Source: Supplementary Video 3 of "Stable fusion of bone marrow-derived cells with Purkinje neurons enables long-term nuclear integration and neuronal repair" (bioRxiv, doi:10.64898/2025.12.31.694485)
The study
The authors image the cerebellar vermis of living mice by two-photon microscopy through a cranial window, to study how bone marrow-derived cells interact with Purkinje neurons, including possible cell fusion. L7Cre-2 mice were irradiated and given bone marrow from mice expressing EGFP ubiquitously; Purkinje neurons were later labelled by injecting a Cre-dependent tdTomato virus.

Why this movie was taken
It is one of the real-time recordings of the two cell types together, in an anaesthetised mouse. Single panel. Magenta: Purkinje neurons (tdTomato). Cyan: donor bone marrow-derived cells (EGFP). Signal in both channels at one place appears pale or white. The stated acquisition rate is 0.4 frames/s, played at 10 frames/s. The printed clock runs from 00:00 to 00:49; its units are not labelled, but hours:minutes fits the number of frames better than minutes:seconds. The exact frame interval is unsure. Scale bar 20 µm.

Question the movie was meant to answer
How do the bone marrow-derived cells behave around Purkinje neuron cell bodies over time, and what contacts, if any, do they make?

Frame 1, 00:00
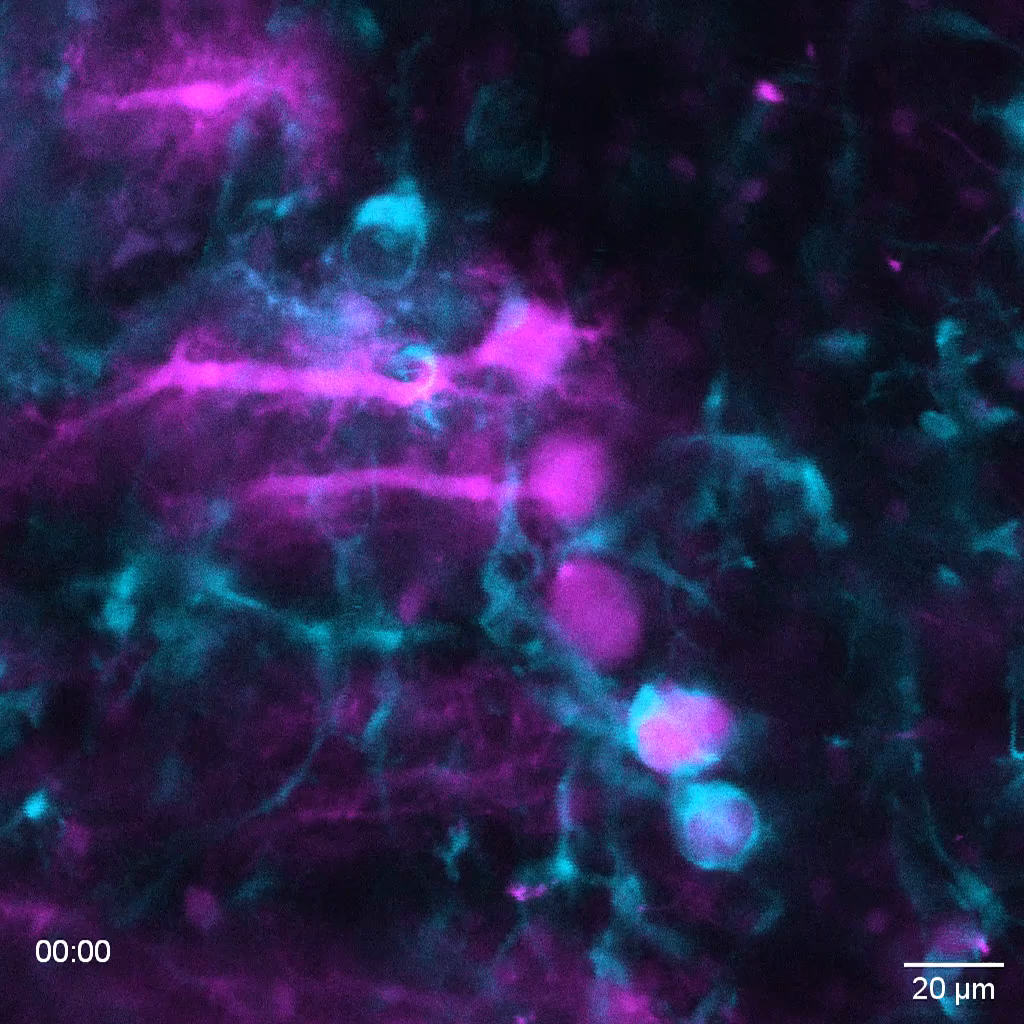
This is the Purkinje cell layer of a living cerebellum, where large neuron bodies sit in a row between the granule cells and the molecular layer, into which their dendrites extend. Purkinje neurons provide the cortex's only output and are not replaced in adults. Cre in these neurons switches on tdTomato, while EGFP marks donor-derived cells. After irradiation, marrow-derived cells are known to enter the brain and become microglia-like macrophages; resident adult microglia there contact and wrap Purkinje dendrites and somata (PMC10198441). The recording asks whether donor cells merely touch Purkinje neurons, wrap or phagocytose them, or fuse and share cytoplasm.

Many donor cells are branched, with processes threading among the neurons. Several tdTomato-positive somata about 20 µm wide form the row, two with thick dendrites. The upper somata carry little EGFP, apart from a small donor patch on the edge of the topmost, but the two lowest are closely enclosed: one has EGFP patches along its edge, its neighbour a nearly complete rim and a dimmer, mixed interior. Another donor process curls into a small ring on a dendrite, perhaps a phagocytic cup. Beside that dendrite, a thin beaded process carries both markers along its length. It may be a dendrite of a double-labelled, possibly fused, neuron whose soma lies out of plane, or donor and neuronal processes running together. At the enclosed bodies, mixed signal could mean shared cytoplasm, engulfed material or donor membrane above or below; one optical plane cannot decide.

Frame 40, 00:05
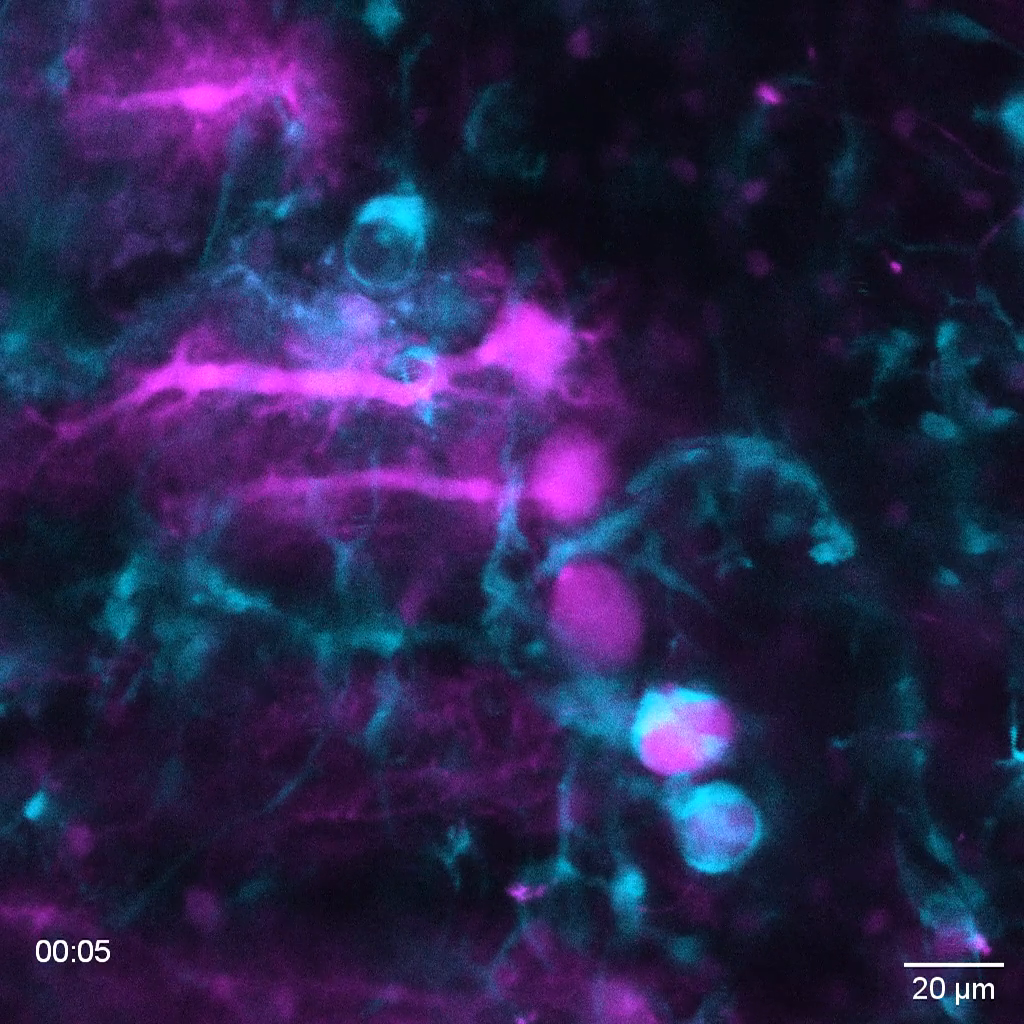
The donor cells are remodelling their processes while the Purkinje neurons stay put, as expected of surveying macrophages. On the granule-layer side of the row, an arched donor cell loses its upright process early. A donor process in the gap between two EGFP-poor somata lengthens outward while a tail of the arched cell grows in to meet it, making a continuous-looking arm, and the arched cell's opposite end thickens. Together they fill about 15 µm over the interval; if the clock is hours:minutes, that suits actin-driven extension, although a slight focus shift could have brought an existing process into view, since other donor processes fade.

The two touched somata keep their outlines and gain no obvious EGFP, so contact alone has not mixed cytoplasm. The topmost soma makes the same point: most of the donor patch on its edge disappears over the interval, through withdrawal or loss of focus, and leaves its tdTomato unchanged. On the patchy soma below, EGFP redistributes into a broader cap beside a sharply bounded tdTomato area, favouring a mobile donor cell pressed against or over it. Its neighbour keeps its mixed interior, so fusion there remains open. The ring on the dendrite persists, with the dendrite intact beneath it.

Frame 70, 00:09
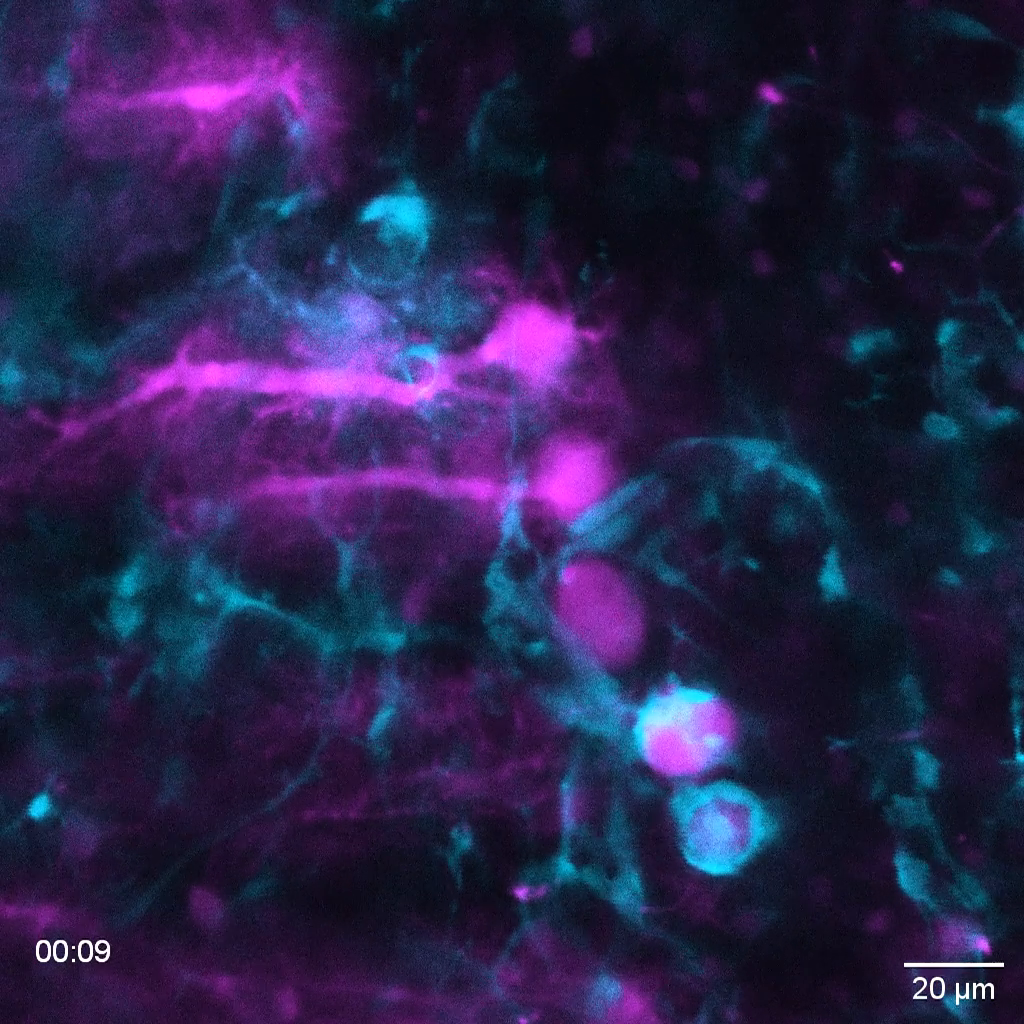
The donor cells are tightening their contact with the two lowest Purkinje somata, while the somata without donor wrapping keep their shape. Around the lowest soma, the EGFP rim broadens gradually into a thick collar with a pointed outer edge, and the mixed interior resolves into a tdTomato-rich ring around a paler centre. A donor cell spreading its cytoplasm around the soma would explain the collar. The centre could be donor cytoplasm above or below, or EGFP inside the neuron, perhaps in its nucleus. Evenly shared cytoplasm should not leave such layers, so wrapping or engulfment looks likelier than complete mixing, although a small focus shift could also expose them.

On the patchy soma, EGFP still divides sharply bounded tdTomato lobes, and a donor veil reaches its edge. Above, the tail of the arched cell slides about 15 µm inward alongside the arm already in the gap, so two donor processes now lie in parallel between the EGFP-poor somata. The arched cell's ruffled far end narrows and advances a few micrometres, consistent with actin-driven movement. The donor patch on the topmost soma is gone and has left no EGFP behind, so that contact ended without visible transfer.

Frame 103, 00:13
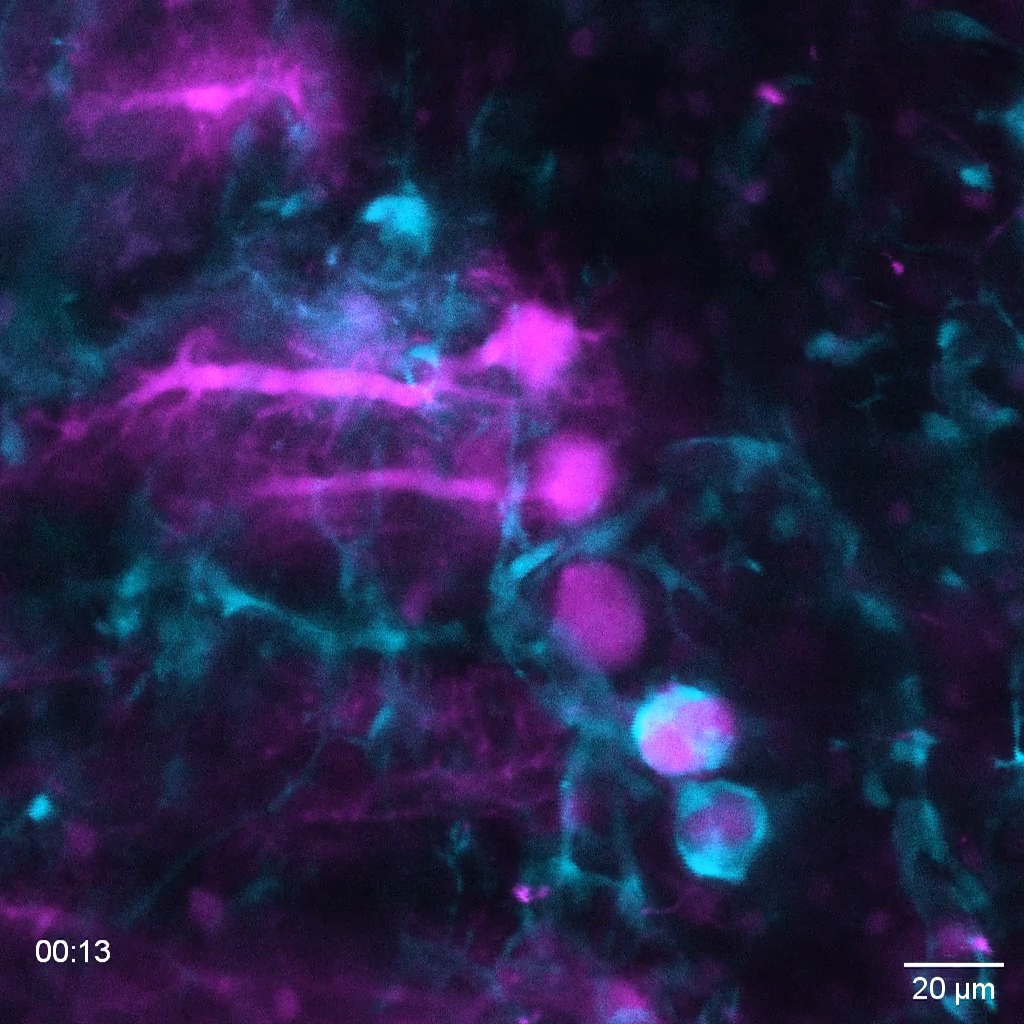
The donor cytoplasm around the lowest Purkinje soma is redistributing. The pale EGFP centre drifts to one side over the interval and merges with the collar, leaving an off-centre tdTomato patch inside an increasingly angular EGFP outline. EGFP held in a central Purkinje nucleus should not slide away like this, so that earlier possibility loses ground. A mobile macrophage moving over, or engulfing, tdTomato-bearing material fits better, although focus drift could shift the layers and fusion is not excluded. The neighbouring soma keeps its EGFP cap and sharp tdTomato lobes, although an EGFP wedge opens between them on the granule-layer side; its markers are still not mixing evenly.

The donor process that slid in beside the arm now crosses the gap between the EGFP-poor somata. Its tip advances about 13 µm, brightens into a blunt rod and reaches a donor cell on the molecular-layer side, while its rear leaves the arched cell and follows through the gap. The arched cell's far end moves outward as its arch dims, partly leaving focus. The rod's passage is directed movement between two neurons, by a retracting process or a small migrating cell. The bordering somata keep their shape and gain no obvious EGFP.

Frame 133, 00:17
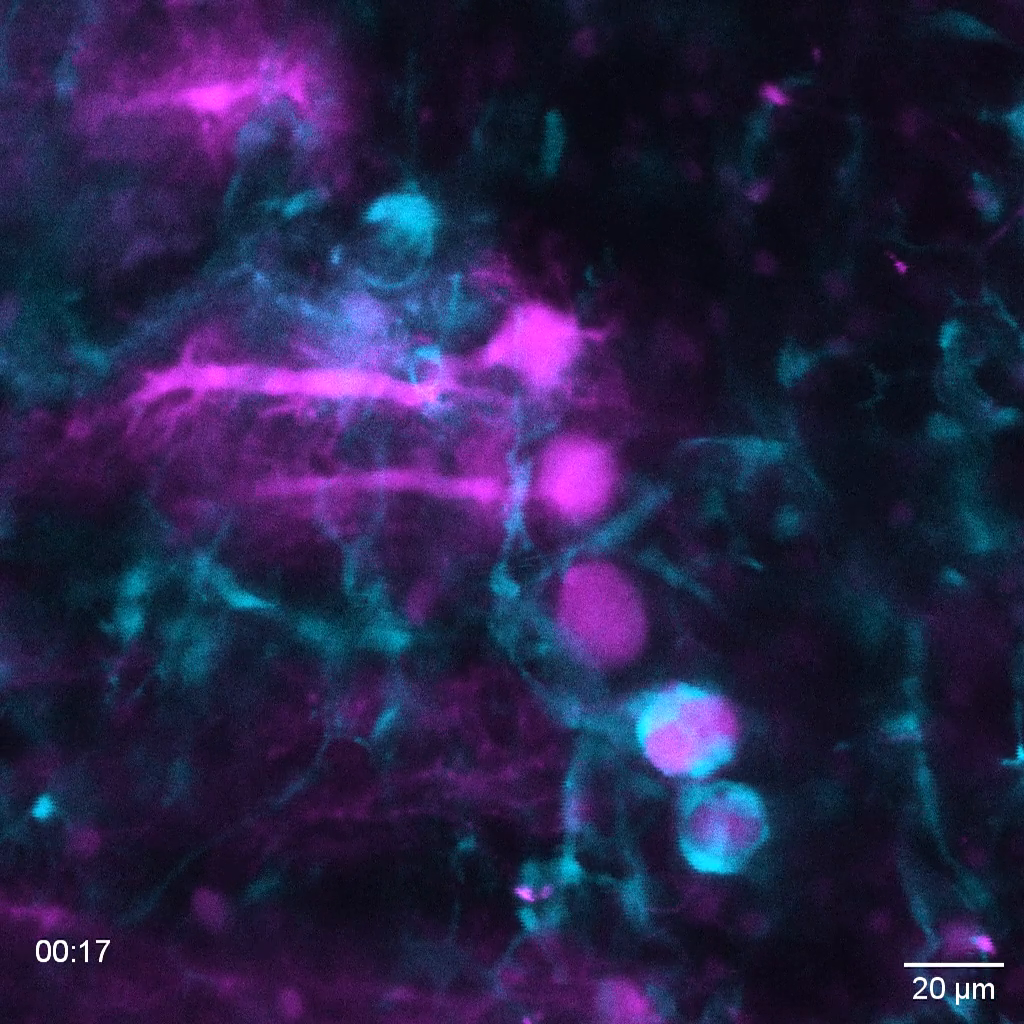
The bright rod finishes crossing between the two EGFP-poor somata: its rear is drawn into the donor cell on the molecular-layer side, where a bright spot remains. Its passage therefore ends with one donor process joining, or folding onto, another donor cell, and neither neuron it passed takes up visible EGFP. The slimmer arm stays in the gap.

At the two lowest bodies, donor cytoplasm keeps shifting without blending with the tdTomato. At the lowest one, a small EGFP point pushes out and then withdraws, the angular collar rounds up, and a pale band again divides the tdTomato into lobes, as a moving macrophage or small focus changes would produce. On the neighbour, EGFP bulges at the edge facing the lowest one, then flattens into a bright patch. Both bodies keep their place in the row, which suits Purkinje somata under a donor covering. Their lobed tdTomato would also suit phagocytes loaded with neuronal material. The lack of a visible dendrite does not decide it, since a smooth neighbouring soma shows none in this plane either.

Below, donor processes gather around a small tdTomato fragment, perhaps sampling debris. The ring on the dendrite persists.

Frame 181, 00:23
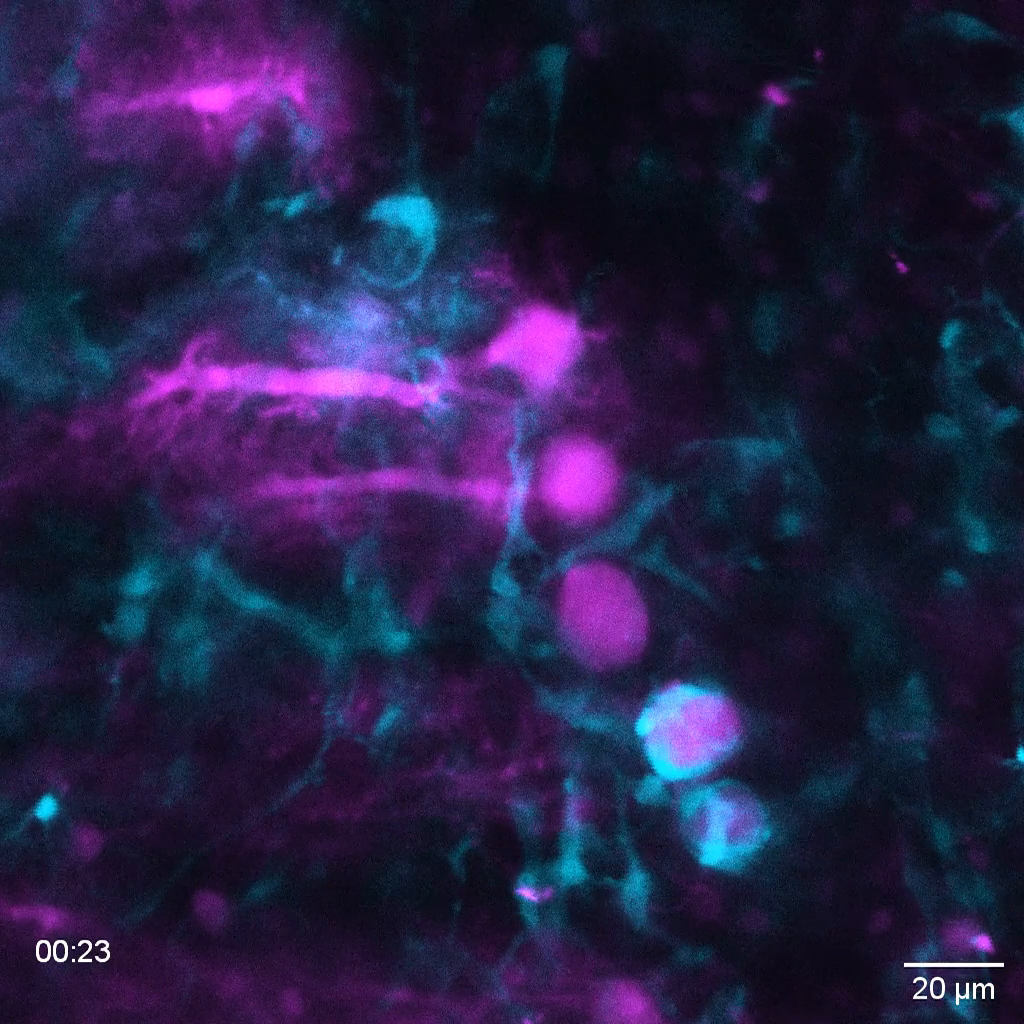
The donor cytoplasm at the two closely enclosed bodies is moving to one side of each while its boundary with the tdTomato persists. On the lowest body, the collar thins on the edge facing its neighbour, and EGFP gathers at the opposite pole, sending an arm back between the tdTomato lobes. On the neighbour, EGFP spreads along the lower edge as a crescent, and the tdTomato lobes look more continuous. About midway, a small donor process appears between the two bodies and stays, perhaps linking their coverings. Such rearrangement fits an active macrophage wrapping or containing neuronal material better than freely mixed cytoplasm, but it cannot exclude fusion or separate wrapping from engulfment.

The arm between the EGFP-poor somata broadens and begins to fork; those neurons remain unchanged. Donor signal around the small tdTomato fragment weakens while the fragment stays put, suggesting sampling without clearance, or a loss of focus. The ring on the dendrite dims gradually, probably as it slips from the plane.

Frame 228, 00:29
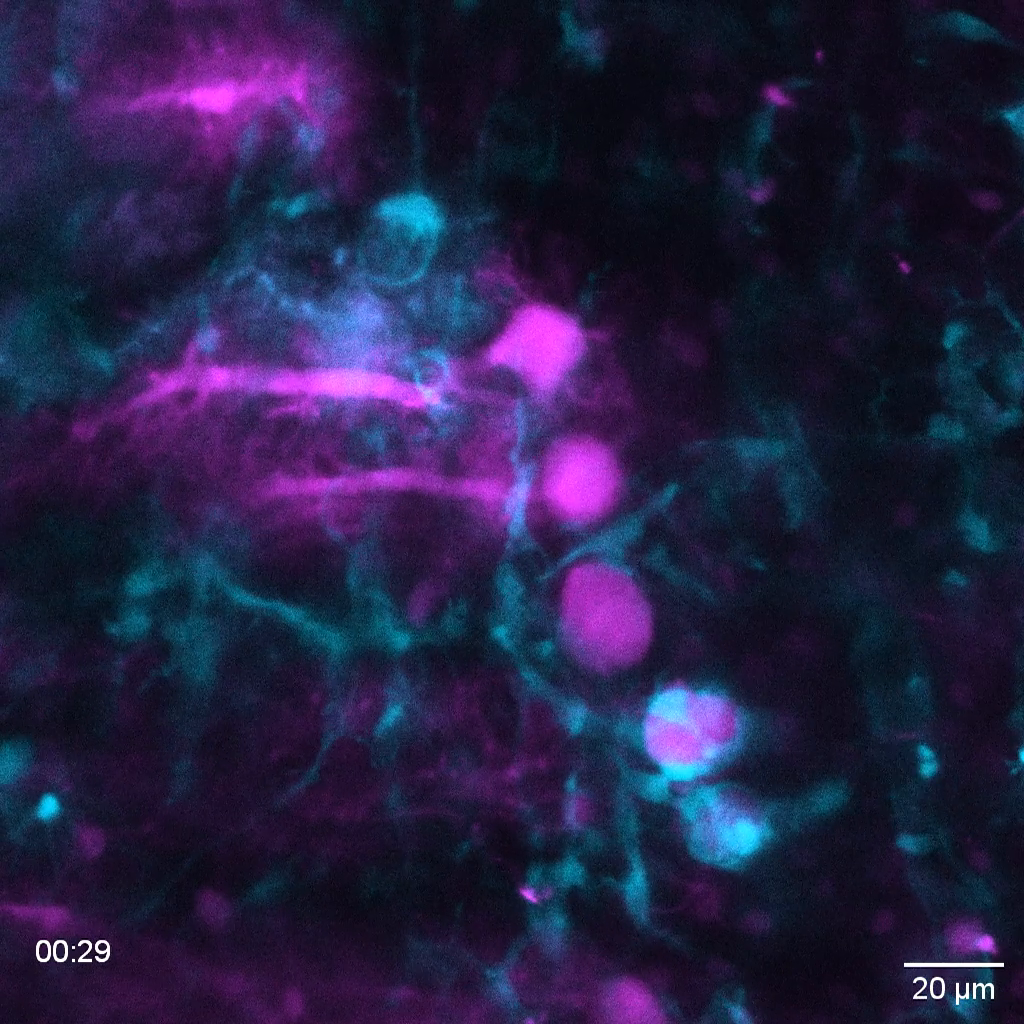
The donor cytoplasm now divides the tdTomato in the upper enclosed body into rounded compartments, reversing the more continuous look I noted at 00:23. EGFP clefts sharpen gradually between two or three smooth-edged lobes and then persist. This resembles a macrophage holding neuronal material in large phagosomes, though donor folds over a lobed neuron could look similar. Fully mixed cytoplasm would not explain such boundaries.

In the lowest body, the tdTomato lobes fade into a mostly EGFP-rich interior by mid-interval, and EGFP concentrates at the granule-layer side. A faint donor process there becomes a distinct, blunt arm about 20 µm long, while the small process between the bodies broadens and stays. The donor cell is probably spreading and reaching outward. The tdTomato loss more likely reflects material moving out of plane than digestion within minutes, and the arm may partly have come into focus.

The EGFP-poor somata remain intact despite persistent donor contact.

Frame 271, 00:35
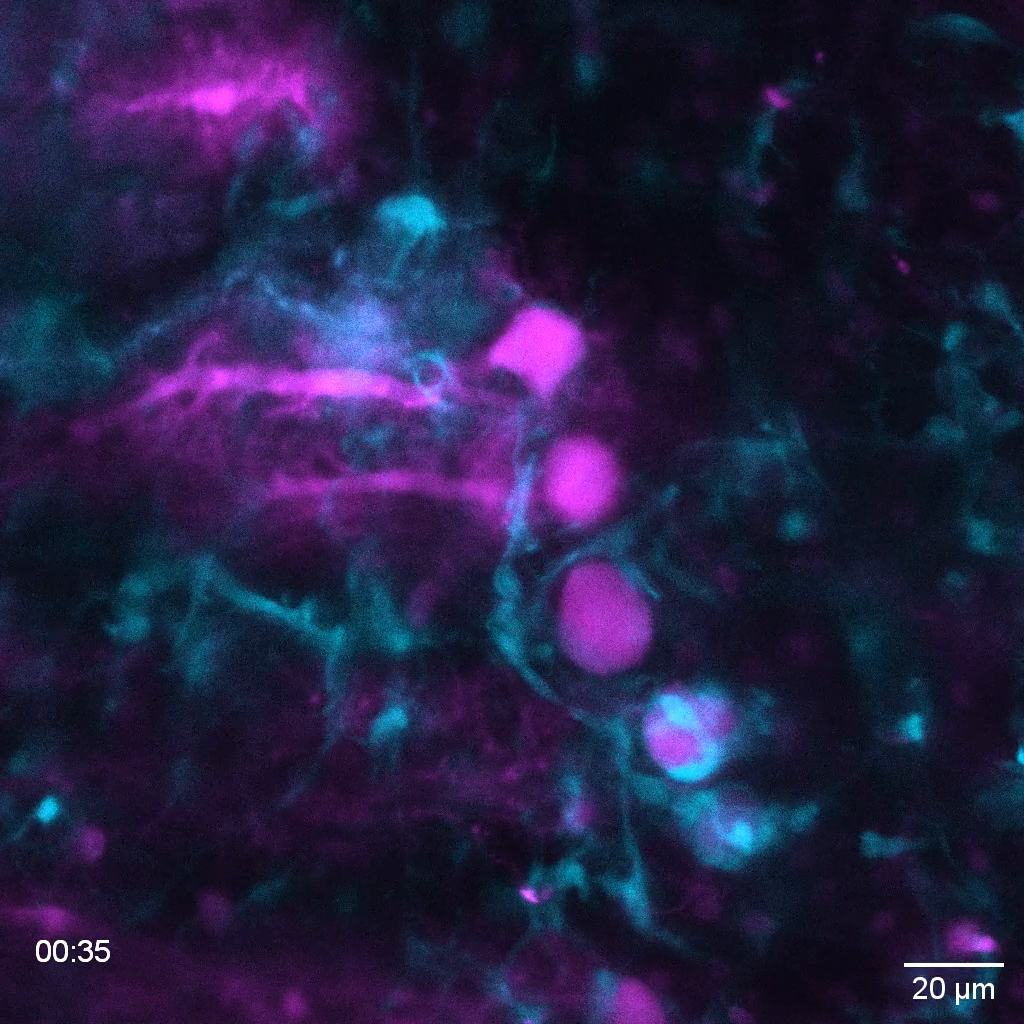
The donor cytoplasm is expanding between the tdTomato compartments of the upper enclosed body. The EGFP clefts broaden gradually, the lobe nearer the molecular layer shrinks into a smaller island, and the other dims late. The boundaries survive, which still favours contained neuronal material or donor folds over freely mixed cytoplasm. The shrinkage could be phagosomes being remodelled, but a slightly different plane through rounded lobes would look the same, so it is not evidence of digestion.

The lowest body's donor arm widens at its base by mid-interval, then shortens and dims, so that outward reach was not sustained. Its bright EGFP patch shrinks, while the process between the two bodies holds steady.

Around the neighbouring EGFP-poor soma, the broad donor arm in the gap thins, while a fine process appears late along the soma's granule-layer flank. Donor processes lie close around this neuron, yet it stays smooth and gains no obvious EGFP. The ring on the dendrite sharpens again without visible damage to the dendrite. Nearby, the thin double-labelled process can now be followed for over 40 µm into the molecular layer. Unlike the donor processes it keeps its path, as a dendrite would, and its soma is probably the blurred double-positive patch at its base.

